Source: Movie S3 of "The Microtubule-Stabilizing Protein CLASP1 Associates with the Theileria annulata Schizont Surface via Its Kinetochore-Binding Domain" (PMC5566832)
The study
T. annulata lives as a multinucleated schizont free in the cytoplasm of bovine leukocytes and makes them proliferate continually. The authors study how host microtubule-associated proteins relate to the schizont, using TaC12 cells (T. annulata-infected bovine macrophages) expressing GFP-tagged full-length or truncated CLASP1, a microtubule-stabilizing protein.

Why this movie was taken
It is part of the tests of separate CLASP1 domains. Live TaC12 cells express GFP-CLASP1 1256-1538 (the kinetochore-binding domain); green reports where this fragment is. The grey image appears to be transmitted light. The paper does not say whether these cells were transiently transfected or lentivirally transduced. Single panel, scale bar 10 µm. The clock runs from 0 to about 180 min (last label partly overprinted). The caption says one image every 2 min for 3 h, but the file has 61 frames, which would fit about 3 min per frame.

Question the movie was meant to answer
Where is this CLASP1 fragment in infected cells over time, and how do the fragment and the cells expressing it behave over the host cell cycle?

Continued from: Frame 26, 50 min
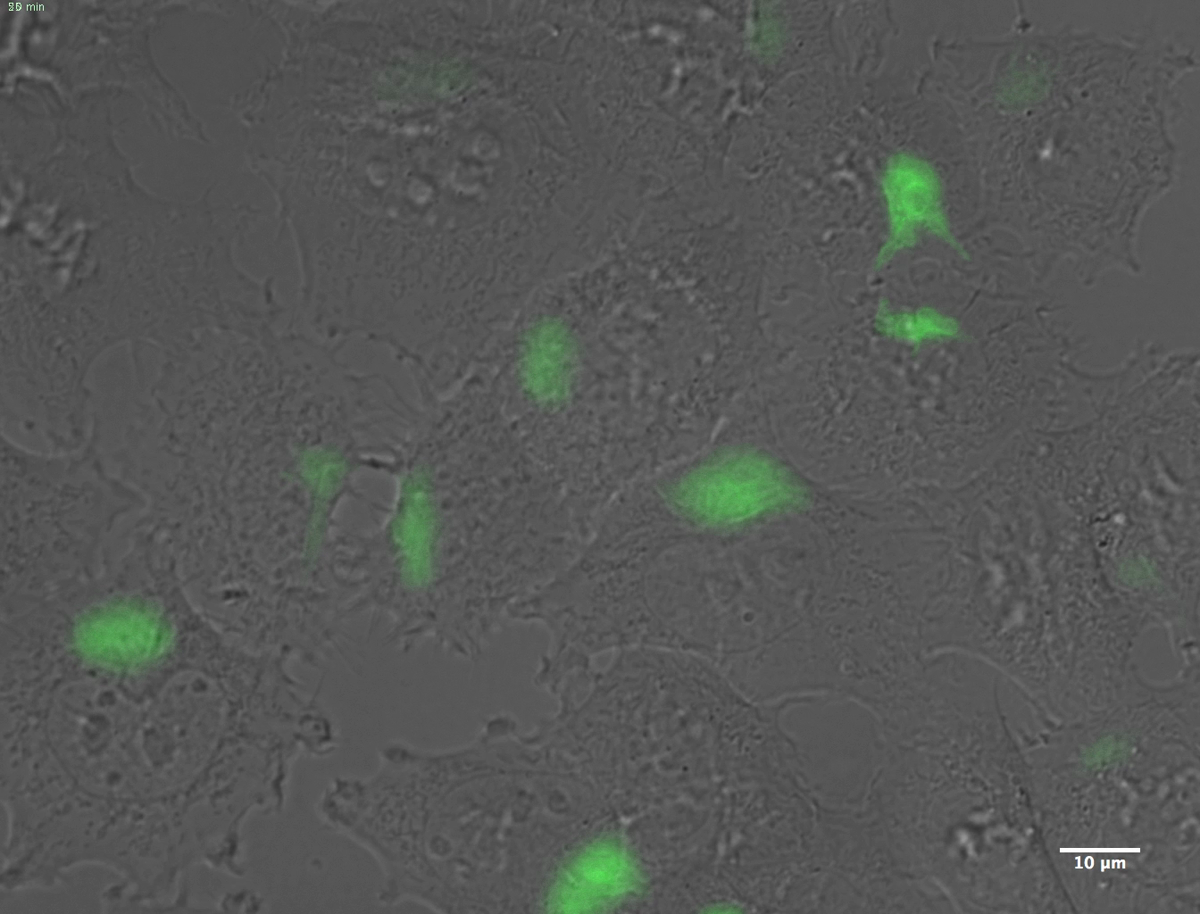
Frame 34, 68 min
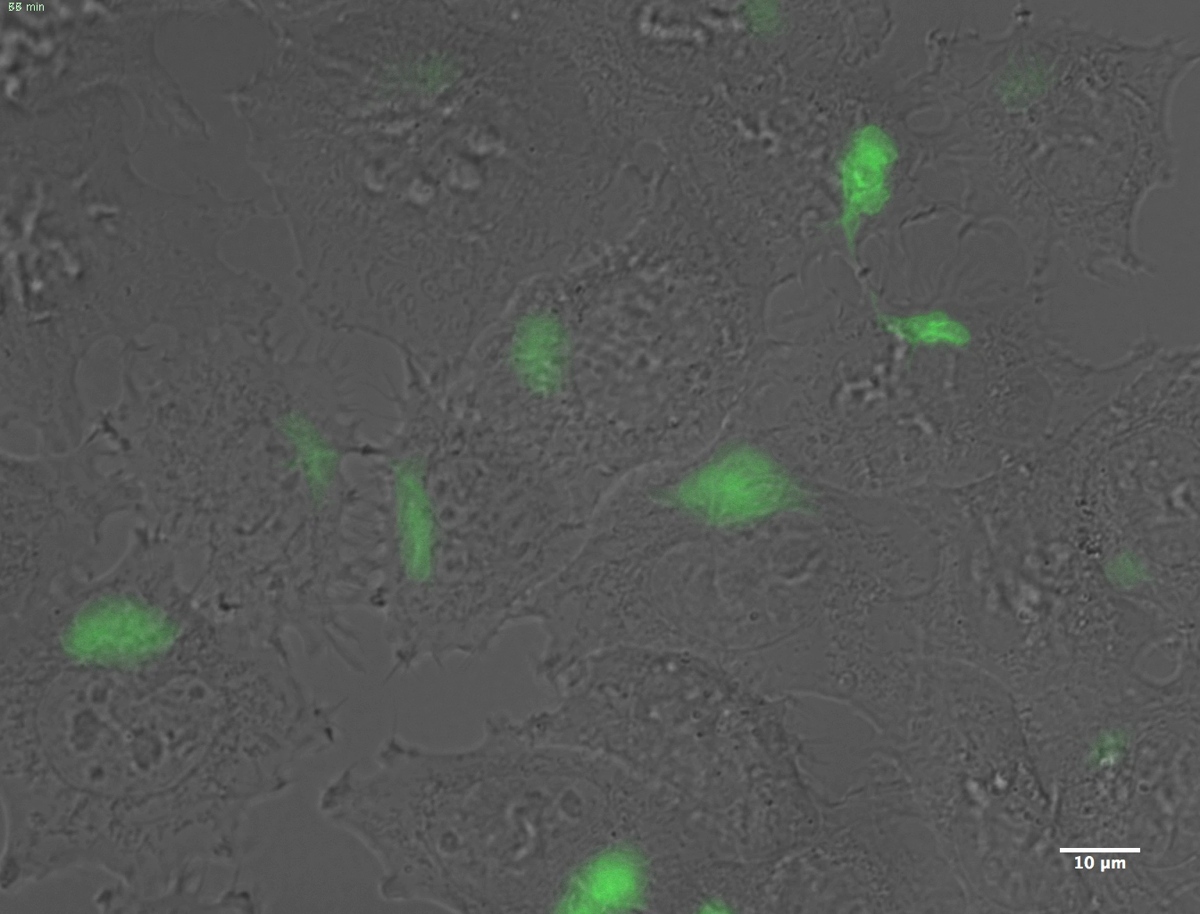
The earlier pair of daughters is still joined, more than 50 minutes after their parasite parted, and they are now drawing out the bridge between them. The dark spot I called a possible midbody remnant sits on a thin strand linking the cells, so it is more likely an intact midbody awaiting abscission. The larger schizont piece first withdrew the prong away from the bridge, then kept the other aimed into it as the piece moved away. Its sister extended a taper into the opposite end, and a short side spur came and went. The pieces' centres are now about 21 µm apart, up from 15. Earlier work describes the middle of the dividing schizont becoming incorporated into the central spindle and midbody (PMC2946958), so bridge microtubules may hold the tips while the migrating daughters stretch them, though simple membrane tethering is possible.

The second pair also keeps its bridge. One piece has lost its thin tail and pushed a broad oblique arm out on the other side of its head, whose corner still points to the bridge; its sister remains a rod. Spread cells hold their masses beside the nucleus. Reshaping is fastest in the recently divided cells, though not exclusive to them.

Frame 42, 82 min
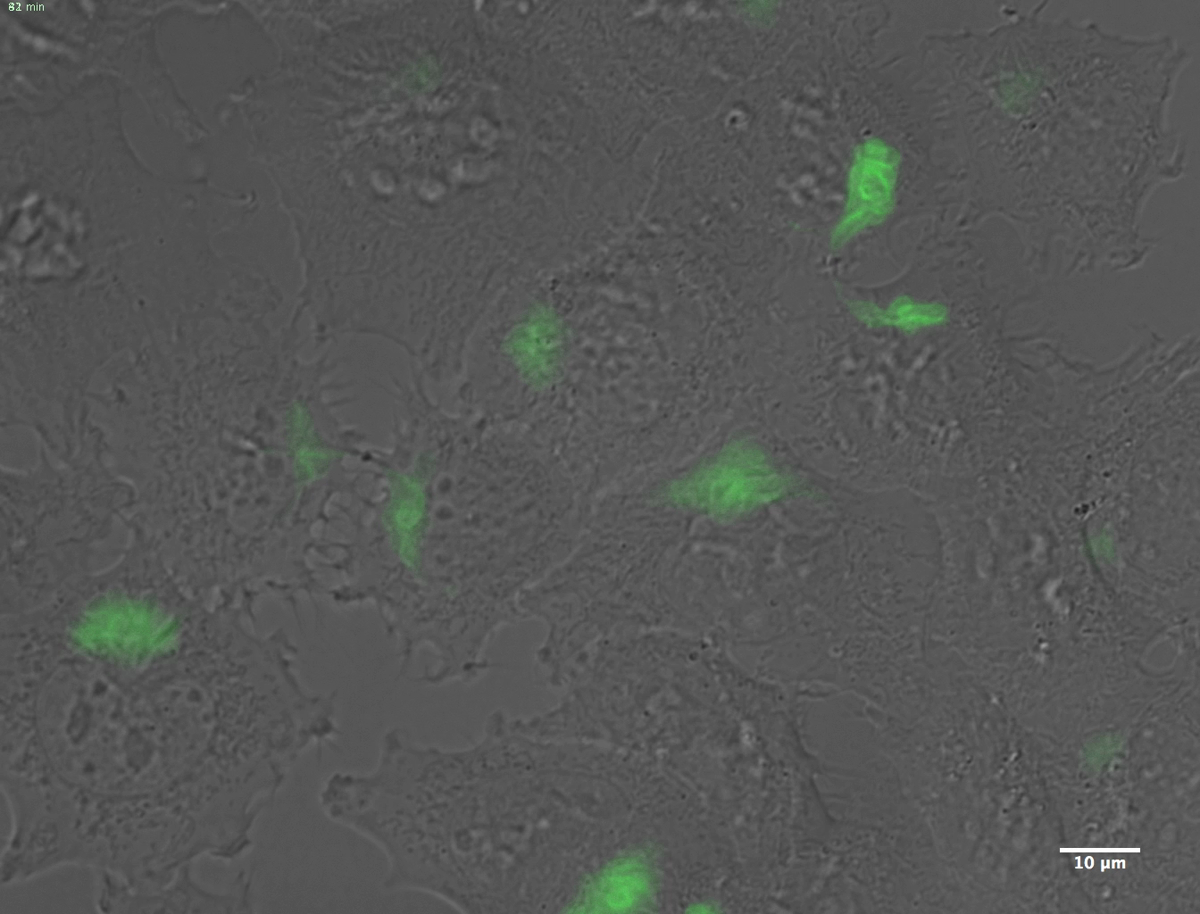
The earlier pair of daughters has reversed course, drawing back together on a bridge that has shortened but probably not been cut. The dark midbody still sits between them at least 69 minutes after their parasite parted; the overprinted clock also allows about half as long again. The centres of the schizont pieces have steadily closed from about 21 to 17 µm. The larger piece's thin tail has thickened into a broad taper, while its sister's long tip has shortened and faded but still points at the midbody. The stretching I described at 68 min was therefore not a one-way step toward abscission. Piece shape seems to follow the distance between daughters, as expected if the tips are tethered near the bridge; bridge microtubules or a membrane link could do this.

The second pair also keeps its bridge. One piece is now an upright body with a corner toward the bridge, crossed by a fine line of fragment that points into it, and its sister has shortened from about 16 to 12 µm. A gap beside the bridge opened, then was partly filled by thin, ruffled cell margins. Spread cells hold their masses.

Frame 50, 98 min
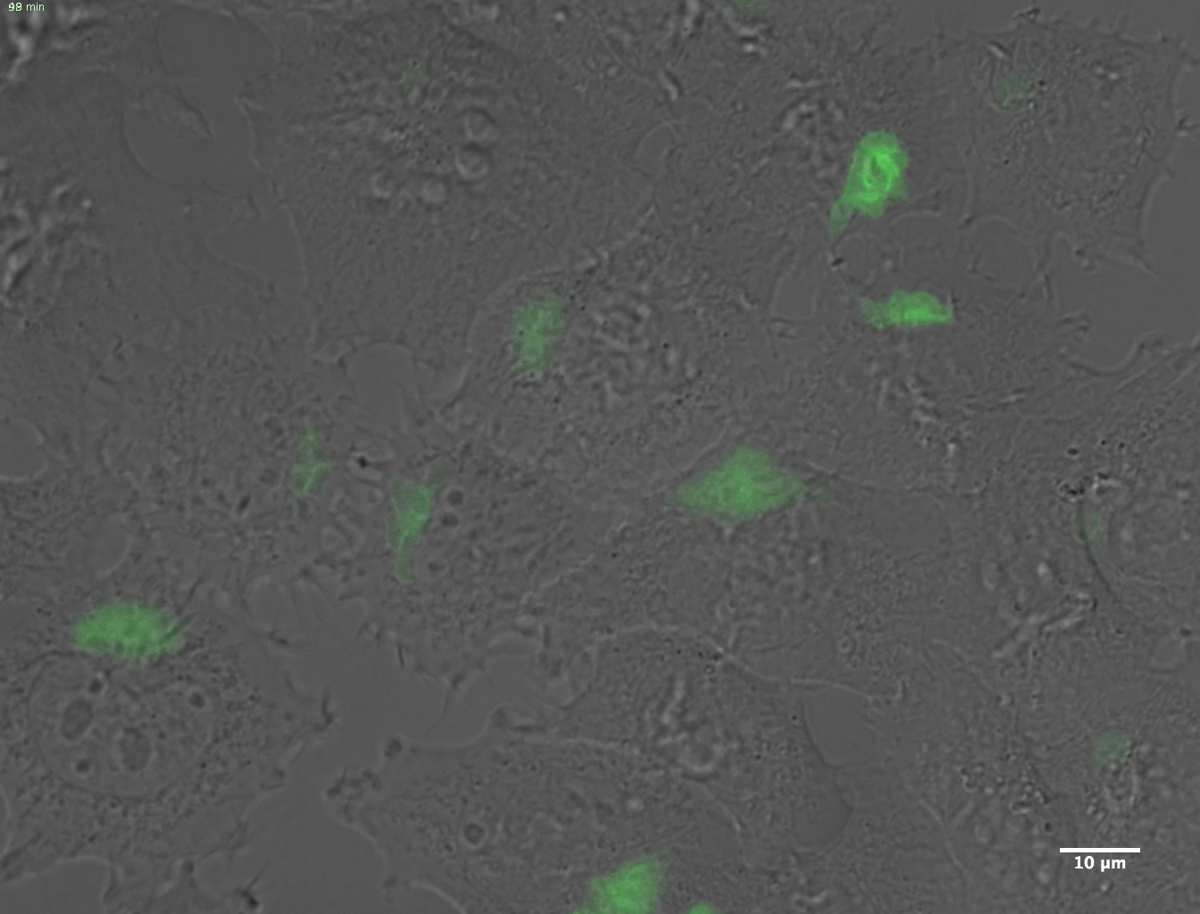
The earlier pair's schizont tips are shifting their contact with the bridge while the cells stay joined. The dark midbody still sits between the daughters at least 85 minutes after the parasite parted, and the centres of the pieces remain roughly 17 µm apart. The smaller piece dimmed and withdrew its long tip until it ended bluntly several micrometres short of the midbody, yet a faint thread now spans much of that gap again. Its sister's taper narrowed and dimmed while its body rounded around ring-like folds. The daughters' spacing barely changed, so distance alone does not set tip shape; changing bridge microtubules or weak membrane attachment could alternately hold and free the tips, but neither is visible.

The second pair also keeps its midbody, on a strand between the cells. One piece has become a thin, branched form, and the other has drawn out a tail on the side away from the bridge, so bridge pulling cannot explain all the remodelling.

Spread cells hold their masses. In one, a nucleus with clear nucleoli confirms interphase, and the fragment lies just outside it.

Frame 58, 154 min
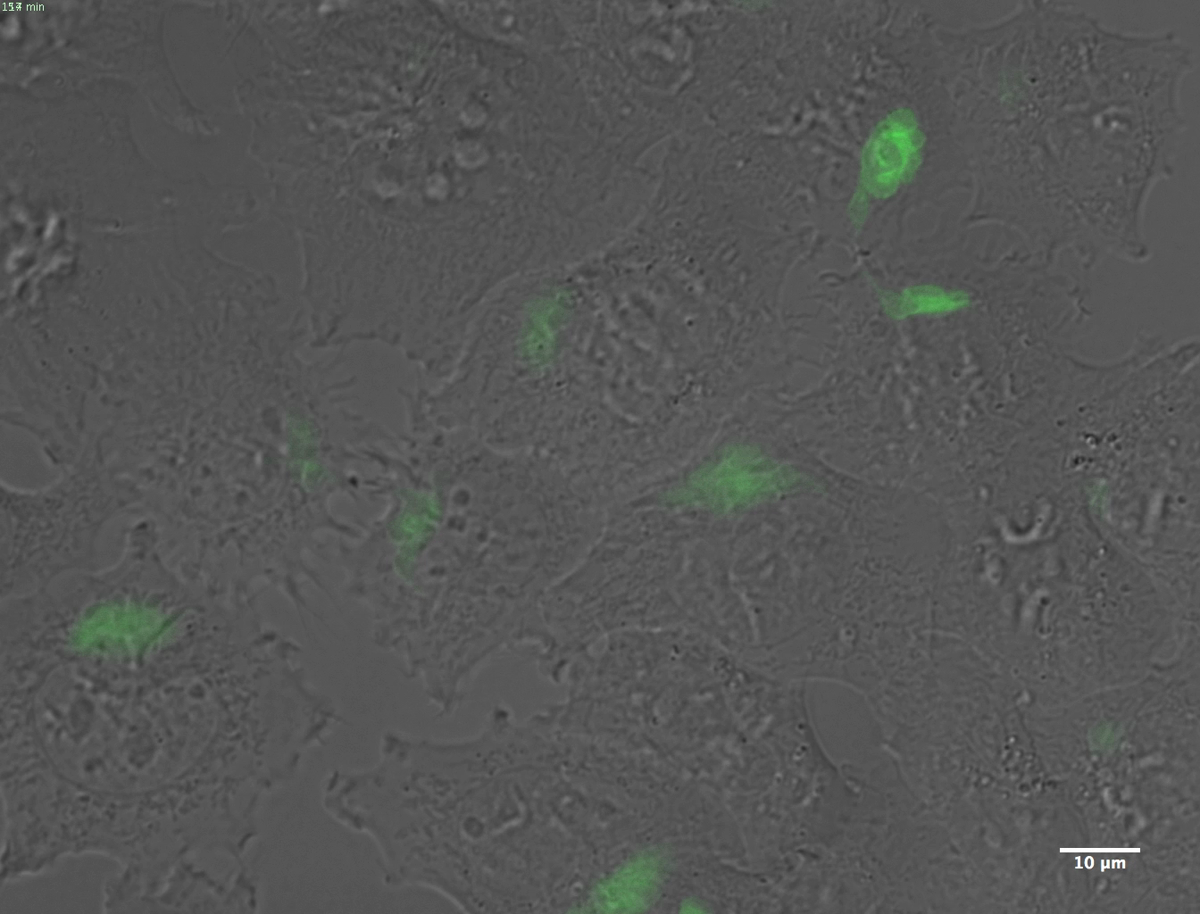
The second pair of daughters may now be cutting its bridge, while the earlier pair keeps its midbody. In the second pair, the dark spot held its place and then swung several micrometres toward one daughter as the strand grew thin and wavy. A dark spot then appeared nearer the other daughter, with no strand resolved to either side, so the bridge has probably slackened or been severed, though ruffled margins could hide a thin remnant. In HeLa cells, bridge microtubules are cut on average 90 min after furrowing, before the membrane (PMC10908825), so this timing would be ordinary. The frame spacing puts this interval at 16 to 24 min; the label superimposes 114 and 171 min.

In the earlier pair, the larger schizont piece has rounded into an ovoid with a clear ring-like fold, and its tail has become a dim bulb on a narrow neck, still aimed at the midbody. The smaller piece's faint thread repeatedly dims and returns, suggesting fluctuating contact through bridge microtubules or a membrane link. The centres have drifted only slightly apart, to about 18 µm.

The second pair's pieces have mostly faded, with one tail shortened. Spread cells keep their masses, also dimmer.

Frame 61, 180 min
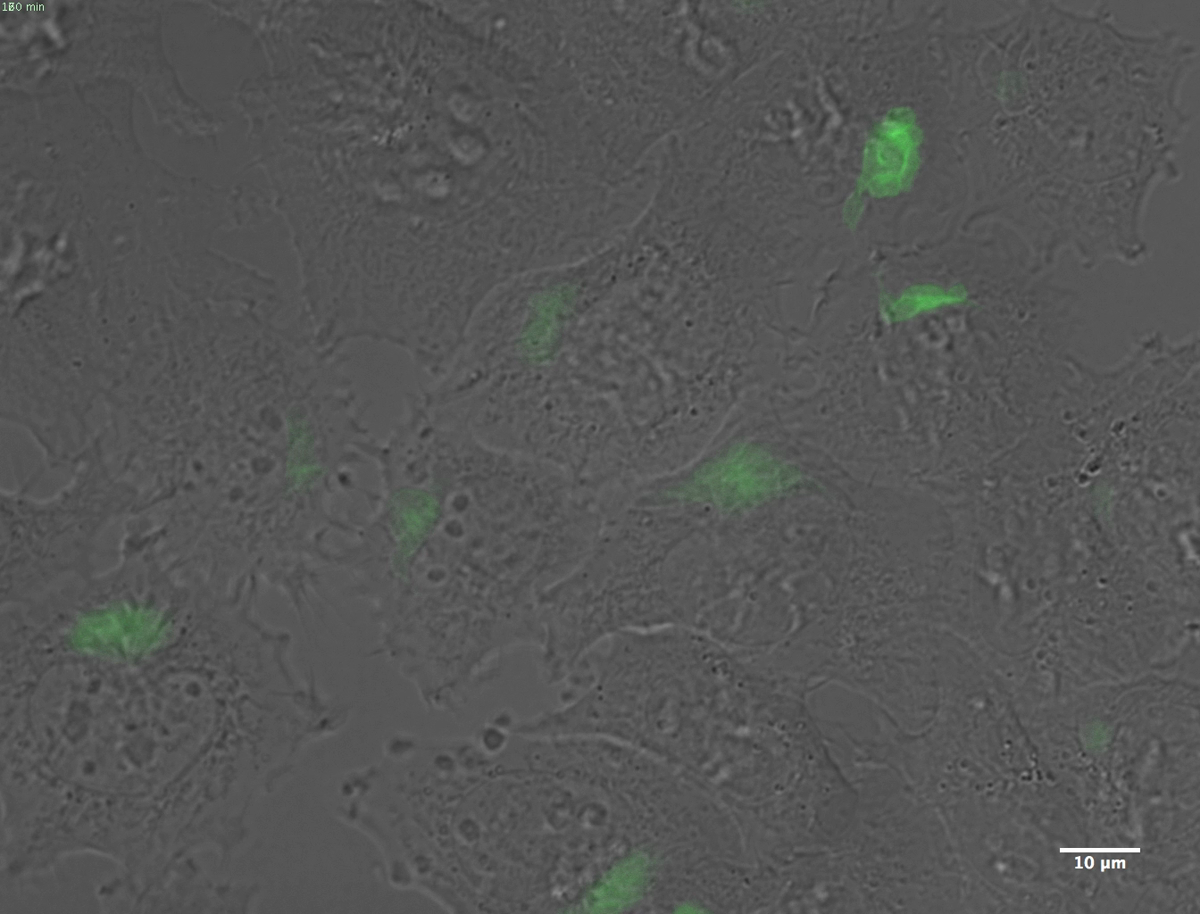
The earlier pair of daughters ends the movie with a midbody still between them, and its schizont pieces are reshaping mainly at their bridge-facing tips. This interval spans only three frame steps, 6 to 9 min. The larger piece keeps its folded oval body and stalked bulb, but the bulb's tip now lies about 4 µm from the midbody, up from about 2.5 µm. Its sister's faint extension shortened, then a short spur reappeared toward the midbody, supporting fluctuating contact; microtubules or a membrane tether could cause this. The midbody itself has lost contrast and no strand is resolved beside it, so this bridge too may be nearing release, though focus could do the same.

Between the second pair, the dark spot stays isolated, as expected if their bridge has been cut. Their dim pieces and the spread cells' masses are essentially unchanged. The fragment has thus stayed on the probable schizont through two divisions and back into interphase, with no clear kinetochore signal. This agrees with reports that the region is sufficient for parasite binding (PMC6033098). Both cells divided despite expressing it, but without controls I cannot say whether it slows abscission.

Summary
TaC12 macrophages carry the *Theileria* schizont in their cytoplasm, and its surface recruits host microtubule regulators such as CLASP1. GFP-CLASP1 1256-1538 stayed concentrated on one folded, juxtanuclear mass per expressing cell, probably the schizont. A mitotic cell stretched this mass along its division axis by 8 min and split it about 2 to 1 by 14 min. A second cell rounded (8–14 min), began elongating with its mass (20 min) and divided by 28 min into pieces of roughly 3 to 2, fully separate by 38 min. This fits earlier work in which the spindle aligns the parasite and cytokinesis partitions it (PMC2946958), though neither microtubules nor DNA was labelled here.

Inherited pieces then became rods, tapers and folded bodies while midbodies persisted between the daughters. The earlier pair kept its midbody to the end; the second pair's bridge was probably slackened or cut shortly before. Masses in most spread cells kept their places, but the central cell's turned about 20° and became a tapered diamond by 38 min. Fading was uneven: from 14 min on, the earlier pair kept about 40% of its signal, other masses 5–23%, so bleaching alone may not explain it. The clock superimposes a 2-min and a 3-min series, so the movie lasts 120 or 180 min; times up to 98 min follow the shorter series, and the label read as 154 is 114 over 171.

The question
The movie answers this partly. It shows clearly that the fragment stays on one compact structure in interphase (all frames), during division (8–28 min) and in both daughters afterward (38 min to the end), with little visible on microtubules or in the cytoplasm. The folded outlines favour binding at the schizont surface, but no parasite marker here proves it. Companion data support it: live full-length GFP-CLASP1 marks a similar striped body in TaC12 cells, endogenous CLASP1 outlines the lobes of the p104-labelled schizont, and this same region, differently tagged, was recruited to the parasite surface alongside a schizont marker (PMC6033098). I saw no clear kinetochore signal; without DNA or kinetochore labels, and with a very bright mass nearby, weak binding could be missed. Two expressing cells divided and each daughter received a piece, so expression does not block division or partition. Without non-expressing controls, subtler effects, including slowed abscission, remain untested; bridges lasting this long are ordinary in HeLa cells, whose bridge microtubules are cut on average 90 min after furrowing (PMC10908825).

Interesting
First, the earlier pair's schizont tips repeatedly extended toward the midbody and withdrew (50 min to the end). Bridge microtubules may tether the parasite, or a membrane link may remain. I am confident of the movements, not the cause. Imaging tubulin and a schizont membrane marker, then cutting the bridge or depolymerizing microtubules, would separate these.

Second, both divisions gave unequal pieces, the first more so, whereas earlier work describes nearly always symmetrical partition (PMC2946958). Furrow position relative to an off-centre schizont may set each share. Confidence is moderate, since one focal plane does not measure volume; three-dimensional imaging with parasite nuclei labelled, over many divisions, would test it.

Third, schizonts also reshaped slowly in interphase: the central mass grew points, and the lower-left cell's mass, smooth at first, showed a spiky edge at 82 min and at the end. Host microtubules may pull on the surface. The tapering is clear, but the spikes could reflect focus or fading. Z-stacks with labelled microtubules, with and without nocodazole, would tell.

